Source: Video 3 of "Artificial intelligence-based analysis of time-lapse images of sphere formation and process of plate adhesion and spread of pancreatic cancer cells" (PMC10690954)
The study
The authors compare epithelial and mesenchymal human pancreatic ductal adenocarcinoma (PDAC) cell lines in 3D culture, using time-lapse imaging and deep-learning measurement of areas. They film cells in low-attachment plates and, in a separate assay, on normal culture plates.

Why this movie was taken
It belongs to the low-attachment part. The text groups Movies S3 and S4 with the mesenchymal lines (PANC-1, KP4, MIA PaCa-2); which line this file shows is not stated, possibly PANC-1, the first listed. Cells were seeded at 3,000 per well in a round-bottom 96-well low-attachment plate in RPMI-1640 with 10% serum. Single grey transmitted-light panel, 10x objective, no fluorescent marker or treatment mentioned for this assay. Images were taken every 15 min for about 60 h; the printed clock (apparently h:min) runs from 0:00 to 60:45. No scale bar is visible in the first and last frames.

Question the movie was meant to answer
How do the arrangement of the cells, the area they occupy, and their outline and surface change over time, if at all?

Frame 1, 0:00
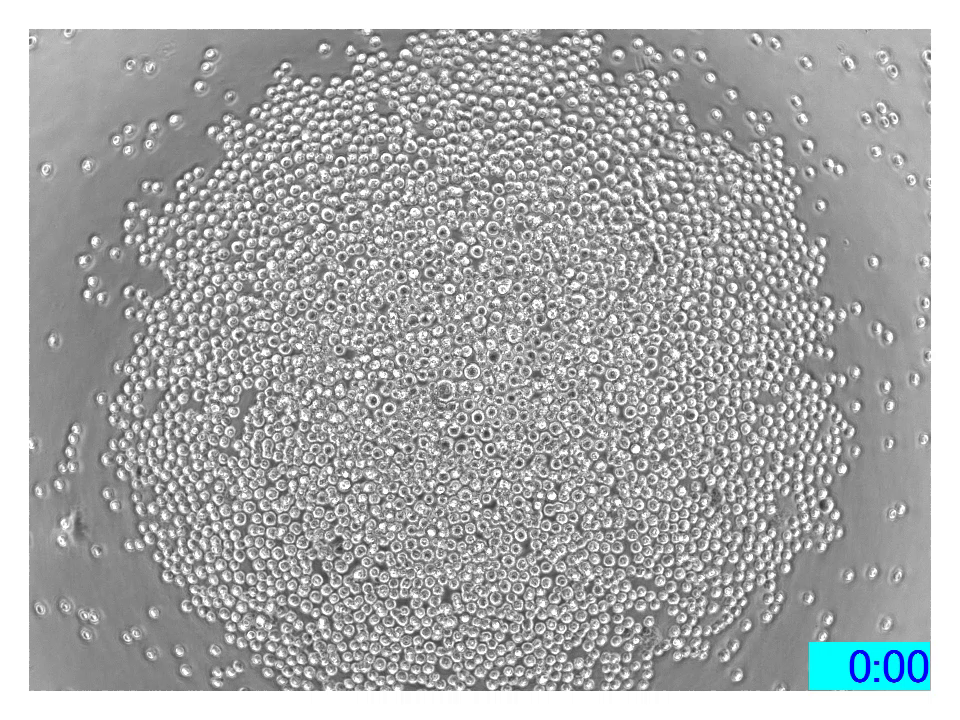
These pancreatic cancer cells have been detached and left with almost nothing to hold but each other. The low-attachment surface denies their integrins a substrate, so any cohesive structure must come from cell–cell adhesion, from matrix the cells secrete themselves, and from actomyosin tension pulling on those contacts. In other spheroid systems, loose contact comes first, cadherins or integrin–fibronectin links then strengthen, and cortical contraction compacts and smooths the aggregate. Mesenchymal PDAC lines generally have weaker E-cadherin junctions than epithelial ones, though N-cadherin and matrix can compensate, so the experiment asks whether these cells merely pile up or actively compact, and how far.

At this point gravity and the curved well floor have probably done most of the gathering. The cells are rounded and mostly individually distinct, as expected for dissociated cells whose cortical tension is unopposed by spreading. They form a broad disc, looser at its rim and apparently overlapping toward the middle, where the cells are hardest to separate. Gaps remain between neighbours, the margin is ragged, and single cells or small groups lie outside. Some cells already touch, but phase contrast cannot show whether they adhere; I see no merged boundaries or smooth shared edge that would indicate compaction. A few larger round cells could be mitotic or multinucleate, which one frame cannot settle.

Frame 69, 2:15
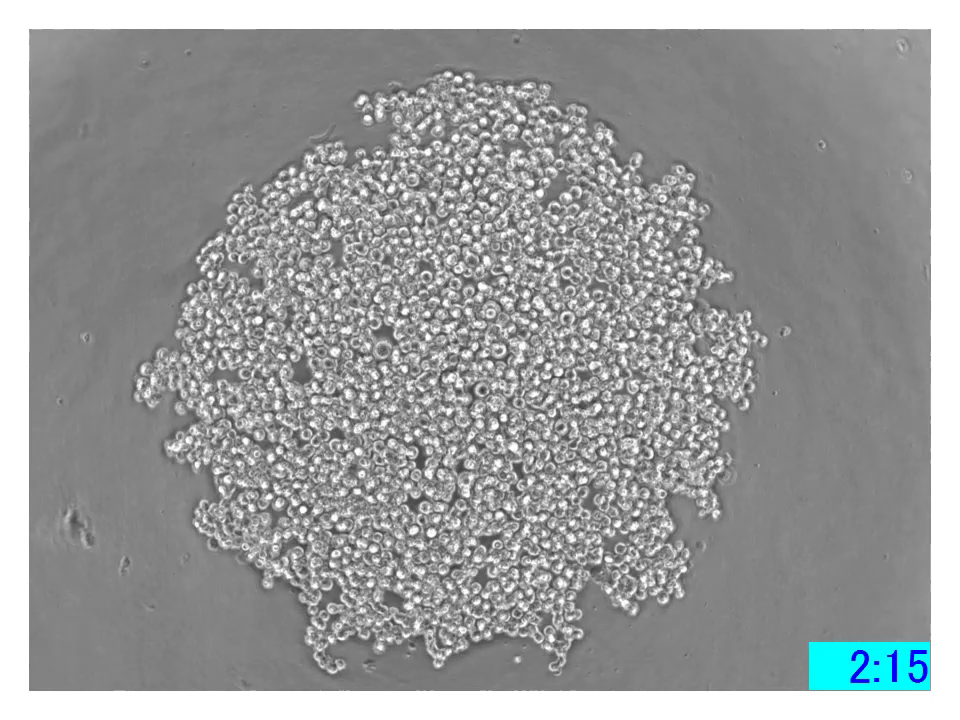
The cells are moving from settling to adhering. In the first 45 minutes almost all the stray cells in view join the disc (from about 65 outside it to about five), and the disc narrows fastest then. Rounded cells without traction probably rolled or slid down the curved floor, though most of the cells were already in the disc at 0:00.

The disc does not stop shrinking after this: it loses a further eighth or so of its area between 1:30 and 2:15, even though its greatest width hardly changes because rim lobes stick out. Its internal order changes as it shrinks. The evenly spaced, bead-like cells of the rim have become short chains and knots, holes are opening between them, and clefts split the margin into lobes. Gravity alone should pack cells more evenly, so this coarsening suggests neighbours now hold together and pull locally, gaining contact in some places and tearing gaps in others. N-cadherin or integrin–fibronectin links are plausible, though unlabelled cells cannot show which. Individual cells remain distinct and the outline is rougher, so this is a loose, linked sheet, not yet a compacted spheroid.

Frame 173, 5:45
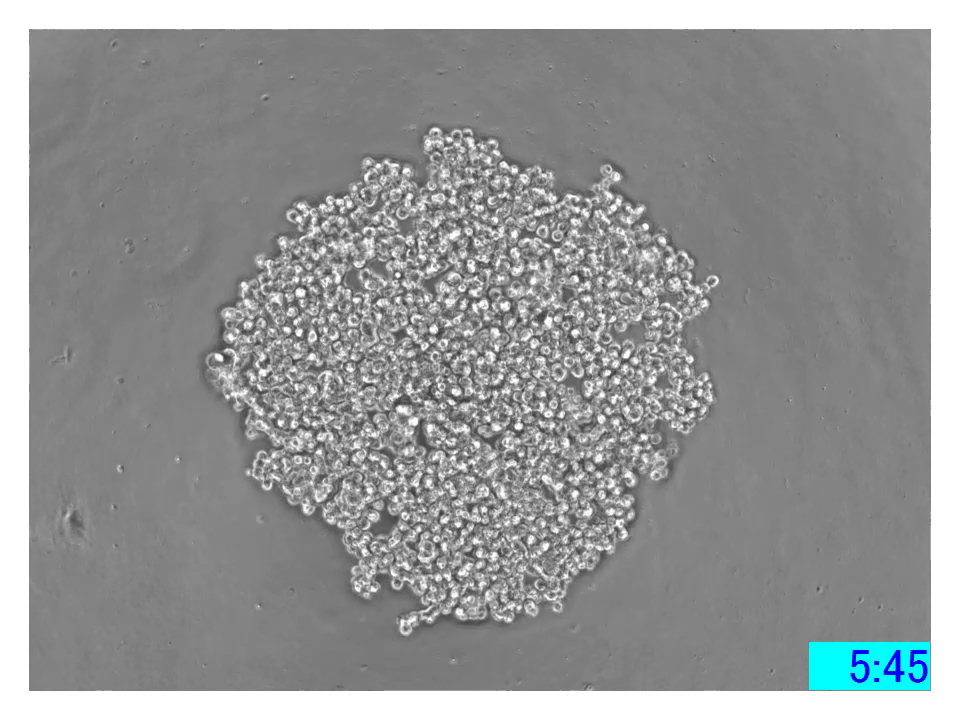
The cells are now drawing the linked sheet inward as a whole. From 2:15 to 5:45 it shrinks fairly steadily on all sides, to roughly two-thirds of its former area. I see no substantial shedding of cells, which means they must be packing closer and probably stacking; out-of-focus patches near the rim fit with cells riding over one another.

Holes within the sheet open and widen between about 3:30 and 4:30, and most have shrunk or closed by 5:45, while the rim lobes are pulled toward the body. Whole groups move together, as expected if actomyosin tension is transmitted through cell–cell or secreted-matrix links: weak links give way, then neighbours make new contacts. Sliding down the curved floor may help, but the local tearing and closing points to active pulling. The cells remain round and distinct and the margin knobbly, so contraction is ahead of surface smoothing.

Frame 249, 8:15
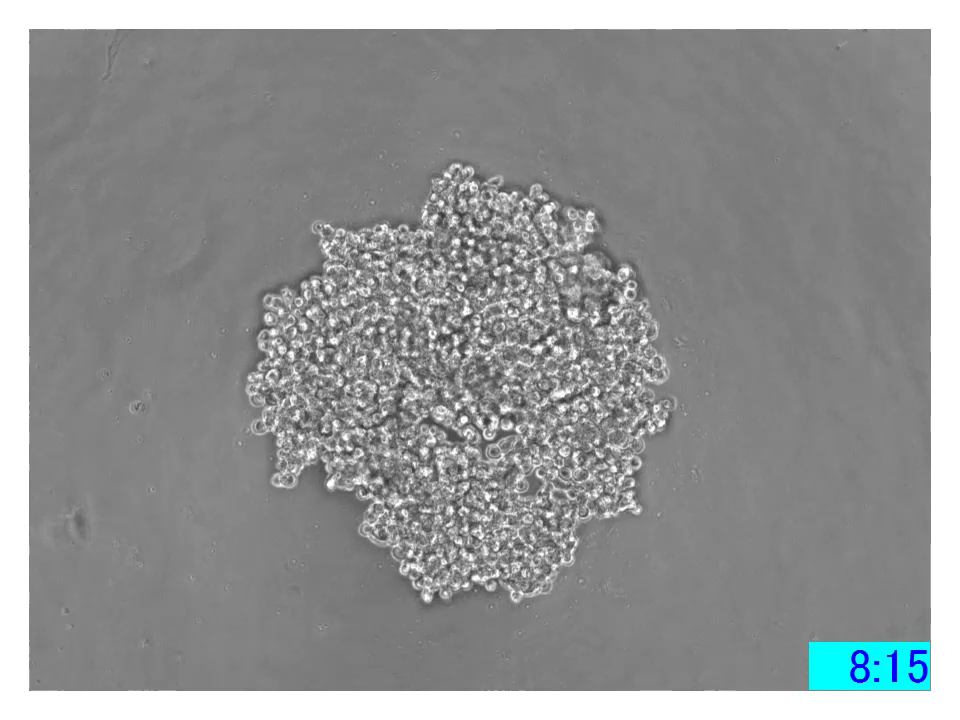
The contracting sheet is now breaking into a few large lobes that pull together as units and partly fold or ride over one another. It loses roughly another quarter of its area, narrowing side to side first and then shortening along the other axis. Hole closure by 5:45 was not final: a gap opens in the interior by 6:00, persists past 6:45, and by 8:15 only narrow slits remain between one lobe and the main body. Tension therefore still tears weak contacts before neighbours rejoin.

A short chain of cells projecting from the rim at 6:30 is drawn in by 7:30, and a blurred flap at a marginal cleft also merges into the body. A new blurred patch near the rim and darker, overlapping cells centrally suggest layering, though depth is not measured. Actomyosin pulling through adhesions remains the likely driver. Deep notches and knobbly, distinct cells show that contraction still outpaces any rounding or smoothing of the aggregate's surface.

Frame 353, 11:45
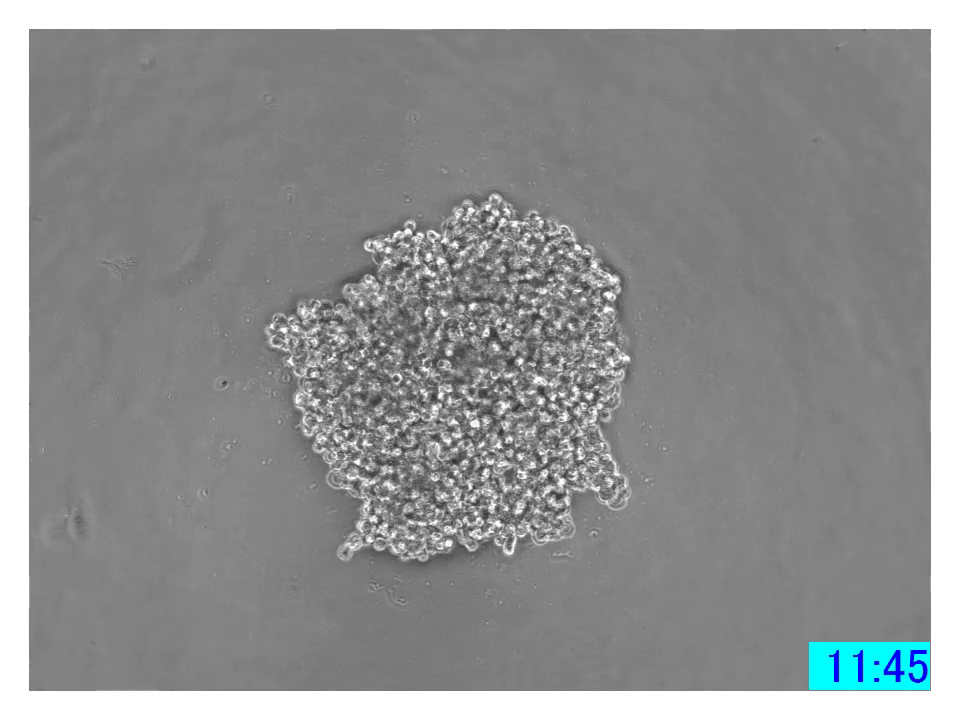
The lobes are being pulled back into one body, and the weak seams between them tear once more before they close. The slits left at 8:15 were not the end of closure: one opens into a hole by 8:45, then shrinks and is gone by 10:30. A second, nearer the rim, widens until about 10:00 and has closed by 11:45. While these gaps are open the sheet narrows but barely shortens; after 10:00 the terminal lobe is drawn in and the end-to-end length falls by about a sixth. Overall the aggregate loses roughly another quarter of its area.

The order suggests that contractile tension stretches the thin bridges until neighbours regain contact across the gap, after which the lobe can be hauled inward. Darker, harder-to-resolve patches in the interior fit with thickening. The margin still has notches, knobbly round cells and a small protruding lobe, so the cells have restored continuity without yet producing a smooth surface.

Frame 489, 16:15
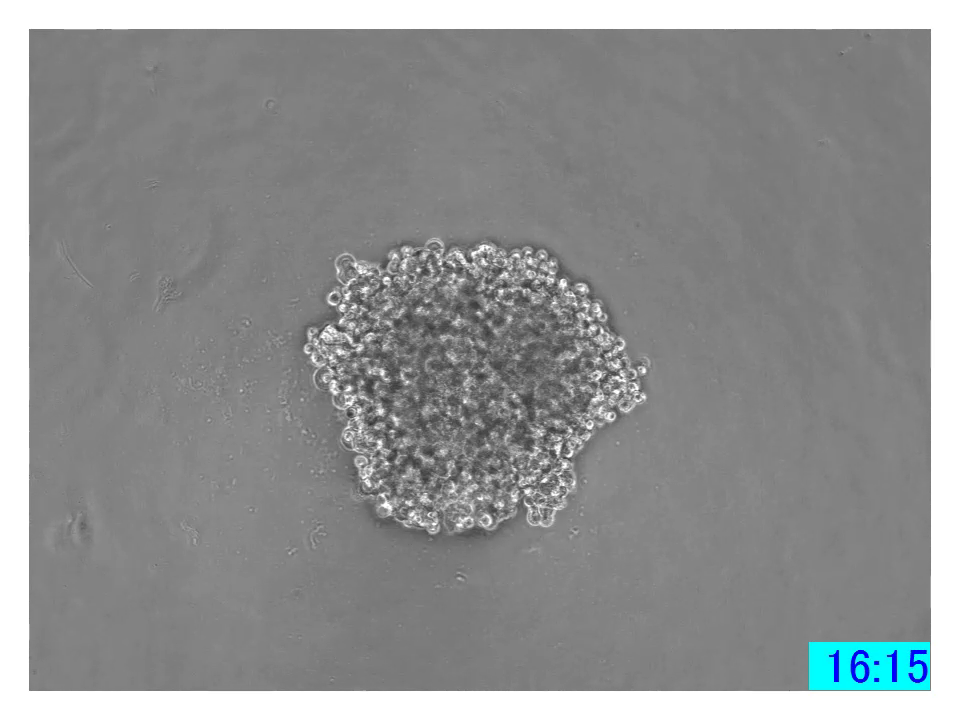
The aggregate is turning from a folded sheet into a thicker mound, with a dense core inside a looser rim. From about 13:00 the darkening patches join, and by 15:30 they form a continuous central region where single cells are hard to resolve, bordered by a few rows of distinct round cells. Greater thickness, and so more light scattering, probably explains this; the darkness alone is not evidence of necrosis.

The aggregate loses roughly a quarter of its projected area, somewhat more than half of it before 14:00, mainly by shortening along the long axis, and then contracts more slowly. Rim lobes repeatedly protrude and are taken back: a chain of cells is stretching out by 12:00, lengthens until about 13:00 and is absorbed by 15:30, and a marginal notch opens and closes over similar hours. Stretching without detaching suggests that cell–cell links bear tension. The outline is rounder, but two lobes remain and rim cells still bulge individually, so surface cells have not flattened or sealed together: compaction leads smoothing.

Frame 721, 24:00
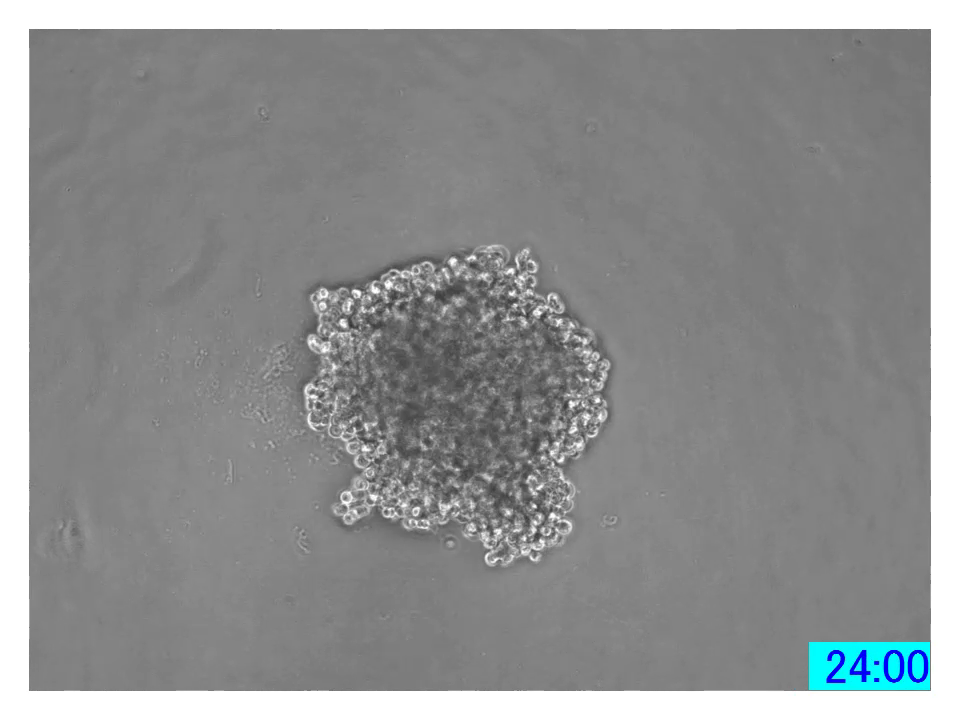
The aggregate is now consolidating its core rather than shrinking. Its projected area falls by only about 5% to a low near 19:00 to 20:00 and has largely recovered by 24:00, with no obvious shedding, so lateral contraction has nearly stopped. Meanwhile the dense interior becomes darker, more uniform and more sharply set off from the rim, as expected if cells there keep packing and stacking; depth remains unmeasured.

The rim stays mobile. The lobe present at 16:15 on one flank tapers into a short chain, then is largely absorbed by 22:30, while a terminal lobe lengthens from 17:30 and persists. A third cluster is pushed or pulled out after 18:45, hangs on a narrow neck by 22:30, yet remains attached. Lobes swing together one way by roughly 30°, then back after about 21:30, suggesting the linked mass can turn as a unit, through uneven pulling or passive drift. The rounding noted at 16:15 was temporary: rim cells remain bead-like, perhaps because rim adhesion is too weak or dynamic to sustain a smooth surface.

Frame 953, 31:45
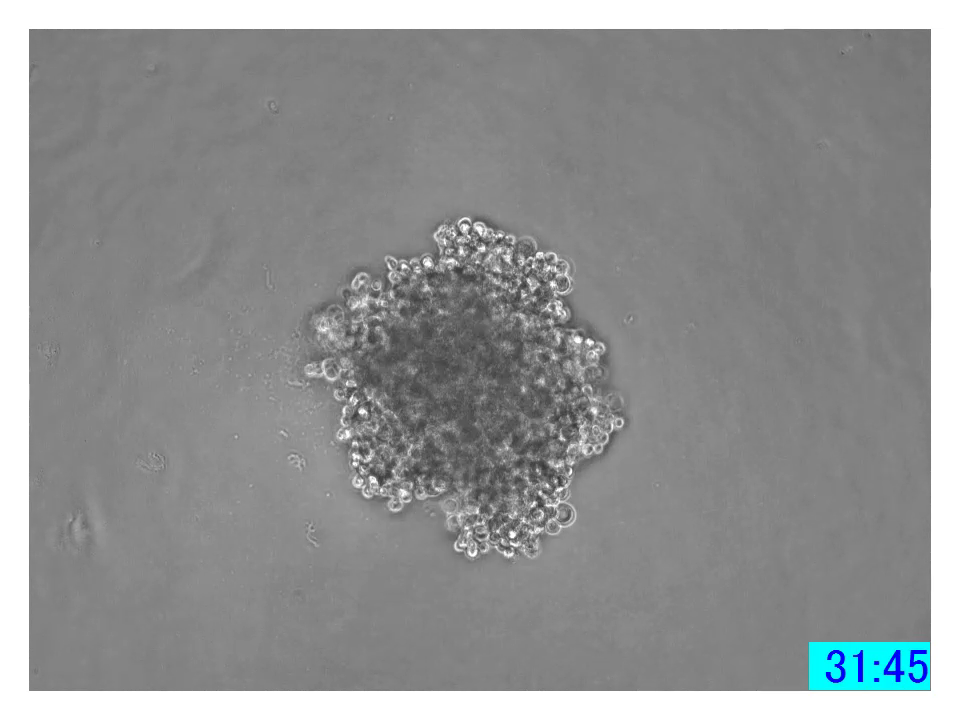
The aggregate has largely reached a balance: its projected area changes little over nearly eight hours, while its rim keeps rearranging. Further contraction may be resisted by the packed core, or offset by cell growth and division, which I cannot resolve here. The core stays dense and single cells there remain hard to make out.

The narrow-necked cluster from 24:00 is not shed but joins a broader marginal lobe by 25:15, and its neck is lost. A thin curved process or chain beside the terminal lobe at 26:30 is gone by 27:45. The outline is then briefly rounder, but by 30:15 lobes project again and a deep notch separates the terminal lobe, which out-of-focus cells partly fill by 31:45. The lobes again swing one way, then back. Rim links therefore seem strong enough to retain cells but too changeable to hold a smooth surface.

A few enlarged, clear round profiles appear at the rim, one persisting from about 27:45; swollen or blebbing cells are likelier than ordinary mitosis given its persistence, but unproven.

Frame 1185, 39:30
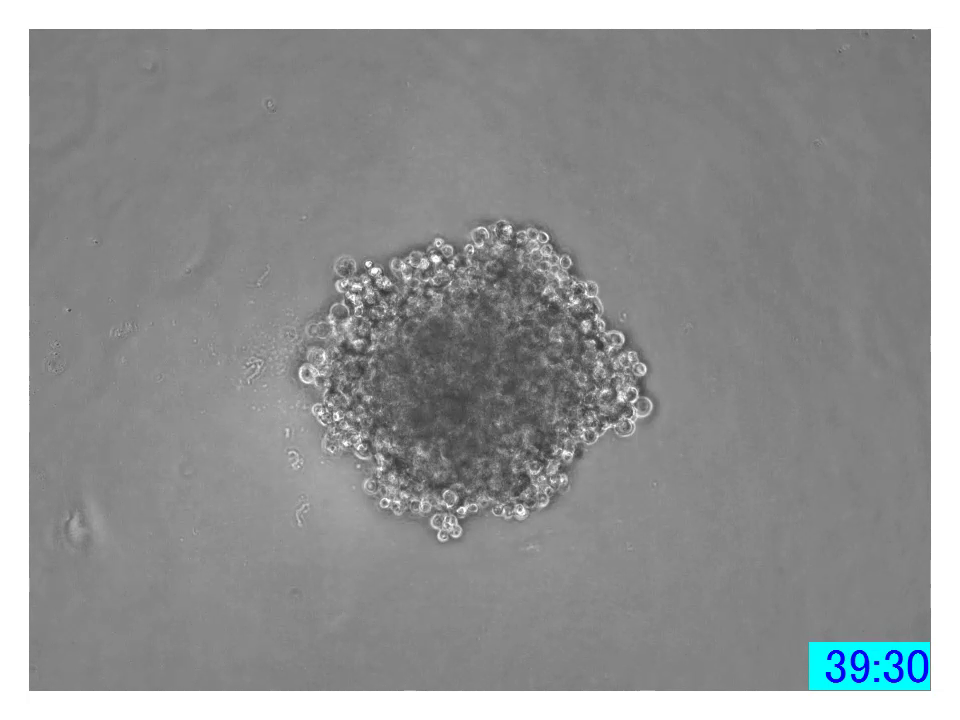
The aggregate now turns as a coherent body while its margin fills in. After about 35:30 several lobes swing the same way around the core: the terminal lobe, still set apart by a deep notch at 35:30, moves up one flank by 38:00 as neighbouring lobes shift with it. Cell–cell links therefore hold the mass together well enough to move as one. Uneven traction by rim cells could drive the turn, but fluid motion in a non-adhesive well could too.

The notch shallows by 37:00, and by 39:30 the terminal lobe has become a broader bulge. The outline is fuller, yet a small cluster now hangs from another edge. Projected area is similar or slightly larger, so contraction has not resumed; proliferation, cell swelling or rim loosening could offset it.

Large, clear round profiles look more common at the rim, still consistent with swelling or blebbing but not proof of death. Rim cells remain bead-like around a dense core, without sealing into a smooth surface.

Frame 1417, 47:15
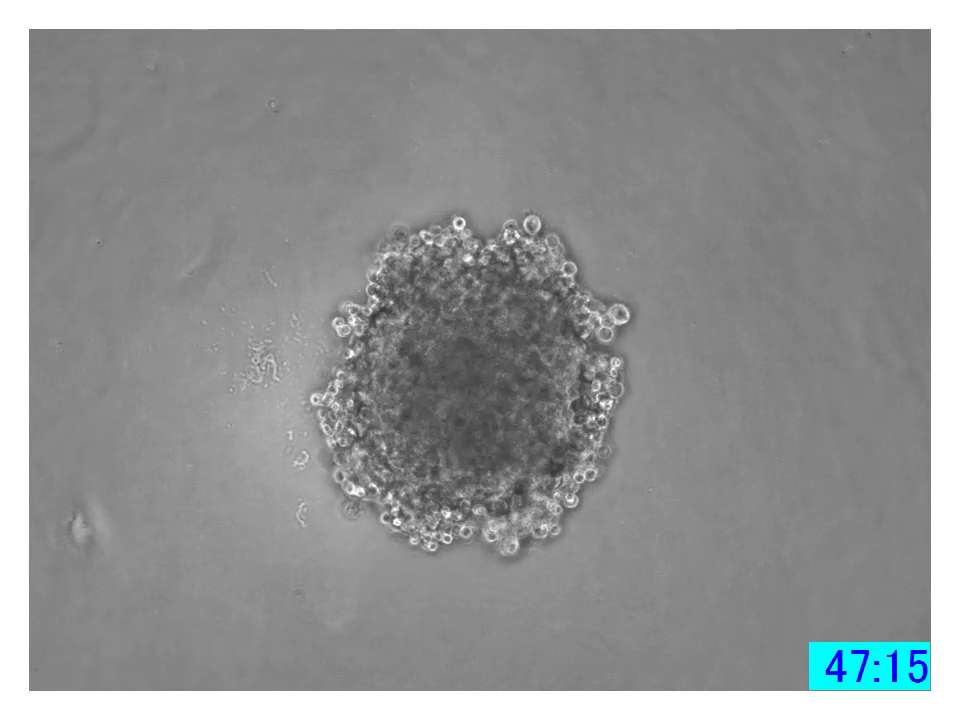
The aggregate continually reshapes its edge and spreads slightly, so contraction no longer gains ground while rim adhesions turn over. Until about 43:15 it keeps turning as a linked mass, by roughly another 25°: one flank lobe moves up the side, the terminal bulge shifts the same way, and lobes on the opposite side travel down. The small hanging cluster is no longer a separate projection by 40:45.

Between 43:15 and 45:45 the corners flatten and the body becomes a fuller oval, as expected if tension and new contacts draw lobes in. This rounding again fails to last: by 47:15 notches reopen and a small group containing a large, clear cell projects from the flank. Projected area rises by about 5%, continuing the small gain already seen by 39:30; proliferation, cell swelling or loosening of the rim could each supply it, and growth in thickness is not excluded.

The dense core now reaches closer to the edge in places, perhaps because inner rim cells have packed or stacked onto it. Outer cells still bulge individually, so the core holds together better than the surface layer seals.

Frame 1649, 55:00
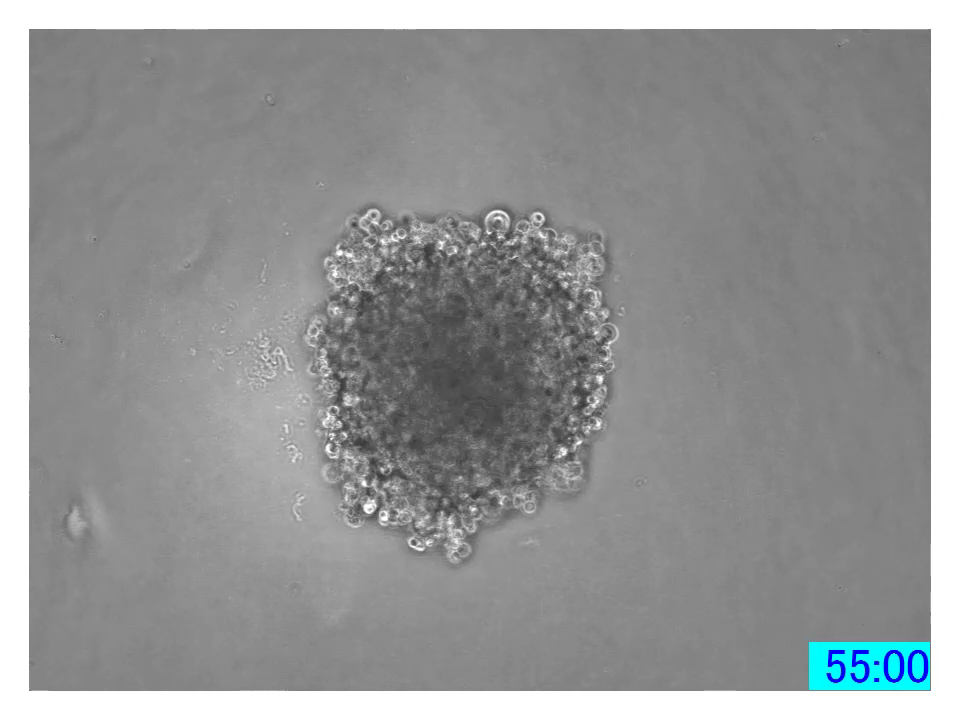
The aggregate's core continues to consolidate while rim cells exchange contacts and the whole body widens a little more. Projected area gains about 5%, and the dense region nearly reaches the flank edges by 51:00, supporting the idea that inner rim cells pack or stack onto it. Since core and outline both enlarge, proliferation or swelling may contribute, but depth and cell number are unmeasured.

The flank group with the large clear cell no longer projects by 48:30. A shelf of cells at one shoulder then stretches into a short overhanging chain by 51:00, undercut by a notch. It is drawn back against the body by 53:30 and merges into a broad corner by 55:00, as a new cluster protrudes at the opposite end. Both ends swing slightly together until about 53:30, then partly return, so the mass still rocks as a unit.

One enlarged, ringed cell stays on the rim from about 49:30 to 55:00, again favouring swelling over ordinary mitosis. Rim cells still bulge individually, so the surface has not sealed.

